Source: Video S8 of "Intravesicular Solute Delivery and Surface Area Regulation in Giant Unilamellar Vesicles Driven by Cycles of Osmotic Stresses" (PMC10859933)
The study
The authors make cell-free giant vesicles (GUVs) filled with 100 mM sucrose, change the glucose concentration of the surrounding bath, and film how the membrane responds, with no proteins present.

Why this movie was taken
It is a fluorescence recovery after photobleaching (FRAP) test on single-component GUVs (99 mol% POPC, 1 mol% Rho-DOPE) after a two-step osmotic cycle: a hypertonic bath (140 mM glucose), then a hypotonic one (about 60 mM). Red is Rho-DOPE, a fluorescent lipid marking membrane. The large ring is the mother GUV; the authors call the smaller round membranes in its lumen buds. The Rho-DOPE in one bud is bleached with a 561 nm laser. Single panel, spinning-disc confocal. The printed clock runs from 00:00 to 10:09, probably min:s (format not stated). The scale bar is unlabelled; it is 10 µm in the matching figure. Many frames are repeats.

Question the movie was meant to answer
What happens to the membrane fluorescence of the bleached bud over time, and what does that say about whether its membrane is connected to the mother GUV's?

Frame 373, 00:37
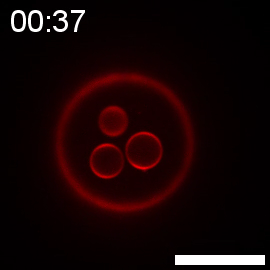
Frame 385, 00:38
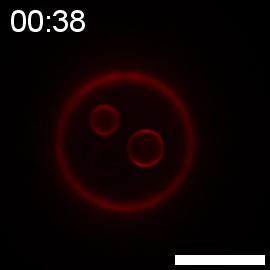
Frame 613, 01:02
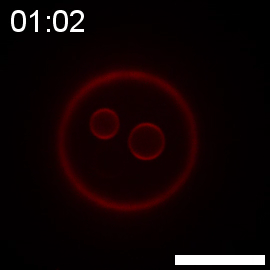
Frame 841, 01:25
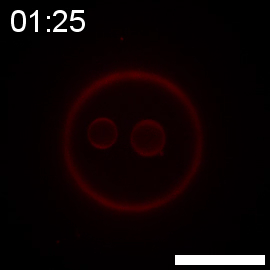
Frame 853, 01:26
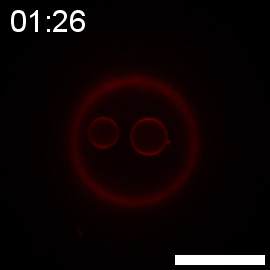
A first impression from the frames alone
The membrane budget suggests mother and sealed buds must have leaked solute, so sealed buds may not have kept the 140 mM bath. Seen: buds of about 3.4, 3.8 and 4.2 µm hold roughly 137 µm², and a 19.2 µm mother about 1,160 µm², so the buds hold about 10% of the total. Known: shrinking a sphere from 100 to 140 mM should free about 20% of its area. If no other membrane was lost, the mother could regain only about 85% of its original volume, which leaves its sucrose near 118 mM against a bath near 60 mM. Bilayers rupture at tensions of several mN/m, so this mother could hold an imbalance of only about 1 mM and each bud a few mM. Inference: the mother probably opened transient pores and lost sucrose. Buds sealed at 140 mM would also have had to leak once the lumen diluted, or they sealed only after much of the dilution. This argues against the summary's guess that strongly concentrated trapped solute keeps them inflated, and it constrains when scission happened.

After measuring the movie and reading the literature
Membrane budget suggests this vesicle probably leaked
In one giant vesicle the visible inner vesicles hold only about a tenth of the membrane, too little for it to dilute itself to match the weaker bath, so it probably leaked sugar, as the authors already propose in general.

The tests that would settle this cannot be run here: the movie has no soluble dye, no starting diameter, no full 3D stack and no bath reading. Everything about leakage in this one mother vesicle is inference.

The question is whether a giant vesicle moved from a 140 mM to a 60 mM bath could have kept all its sugar, given its membrane. The ratio in the finding holds. In four of four focus sweeps the mother's equatorial radius is 86.4-86.9 px; the three visible buds are about 14.1-14.5, 16.35 and 17.8 px. Buds carry 9.5% of the visible membrane, so the mother could regain at most 86% of its starting volume, leaving sucrose near 116 mM. The absolute sizes fail: the supplement gives this movie a 20 µm bar, and Fig. 2b's proportions agree. The mother is about 39 µm across and can hold only 0.2-0.4 mM.

The leak inference is sound but simpler than stated. A sphere that began at 100 mM returns at best to 100 mM; reaching 60 mM without loss needs 41% extra membrane. A floppy start, hidden membrane or an unmixed bath could still rescue it, but I find these unlikely.

The further claims are weaker. The budget does not say when a bud sealed. In other vesicles the authors saw buds keep dye as the bath was diluted, then lose about 40% in ten minutes, with solute transfer in 4 of 5 POPC and 11 of 14 ternary experiments. That favours early sealing followed by leakage. It also leaves trapped solute in the buds, so the argument against solute keeping them round fails.

The paper already holds the essential part: area conservation, tense membranes, a 1 mM threshold, stepwise pores, a bud expelled through a mother pore and a bud burst. Swell-burst relaxation is established.

One extra detail is unresolved. In one of two unbleached buds the outline shrank abruptly at 02:43-02:44 while its ring brightened and its neighbour held steady; best-focus radius is later 2.6% smaller. Counting against a burst: it is under half a pixel, out of focus, already declining beforehand, not followed by re-swelling, and an earlier near-focus pass gave the smaller size. That bud was never tested for sealing.

Verdict: correct ratio, wrong scale; leakage probable and already proposed by the authors; the timing of scission is not constrained.

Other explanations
1. Buds sealed only after much dilution: about 15%. Scission is not filmed here. Against: in other GUVs buds keep dye while the bath signal drops about 80%.
2. Hidden membrane or a floppy starting vesicle: about 7%. Needs 41% extra area against about 10% visible. Frames viewed between equator and a pole show no extra buds, but the whole volume was not sampled.
3. Bath less diluted than stated near this vesicle: about 7%. The method adds 158.3 µL water to about 125 µL; local mixing is untested. The bath would have to stay at about 108-116 mM.
4. Slow sugar permeation or a lasting open pore: about 6% for the mother, 10-15% for buds. Same end state; the authors also cannot separate gradual from pulsed release.
5. For the small bud's step: shape or contact change, or focus-dependent fitting bias about 50%; one burst about 25%; membrane loss, or lipid passing through a neck still open (this bud was never bleached to test sealing) about 25%.

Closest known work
Nearest: PMC10859933 (source, opened): same system; already concludes that mother and buds swell, porate and lose solute. What remains new is only the arithmetic for one vesicle, the scale correction, and an unproven size step in one bud.
PMC4197780 (opened in passages): hypertonic GUVs relax by stepwise swell-burst cycles to a residual difference, with the same Laplace-versus-lysis argument; no inner buds in the passages read.
PMC8785185 (opened in passages): osmotic cycling of DOPC GUVs makes disconnected daughters filled with bulk liquid; they start in and return to pure water, so not the same leak test.
PMC10058475 (opened in passages): theory of daughter vesicles as osmotically active bodies; no leak budget in the passages read.
PMC8121316 (not opened, search opening only): osmotic tension and rupture of GUVs under electric pulses.

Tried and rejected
10 µm per bar: rejected (SI legend, Fig. 2b proportions). Mother size over time: not measurable, the ring is usually an off-equator slice that follows refocusing and drift. Bud size from raw radius: rejected as focus-driven apart from the unresolved 1631-1641 step; the fall at frame 51 coincides with a focus excursion, and the largest multi-frame drops (1981-2001, 2931, 3581, 4551) follow gradual defocus. Large-bud growth of 0.7% (17.64 to 17.76 px): close to scatter (SD 0.04-0.08), not claimed. Lipid counting by brightness: rejected, as whole-image intensity steps down near frames 381 and 621. FRAP recovery of the bleached bud was not quantified by me.

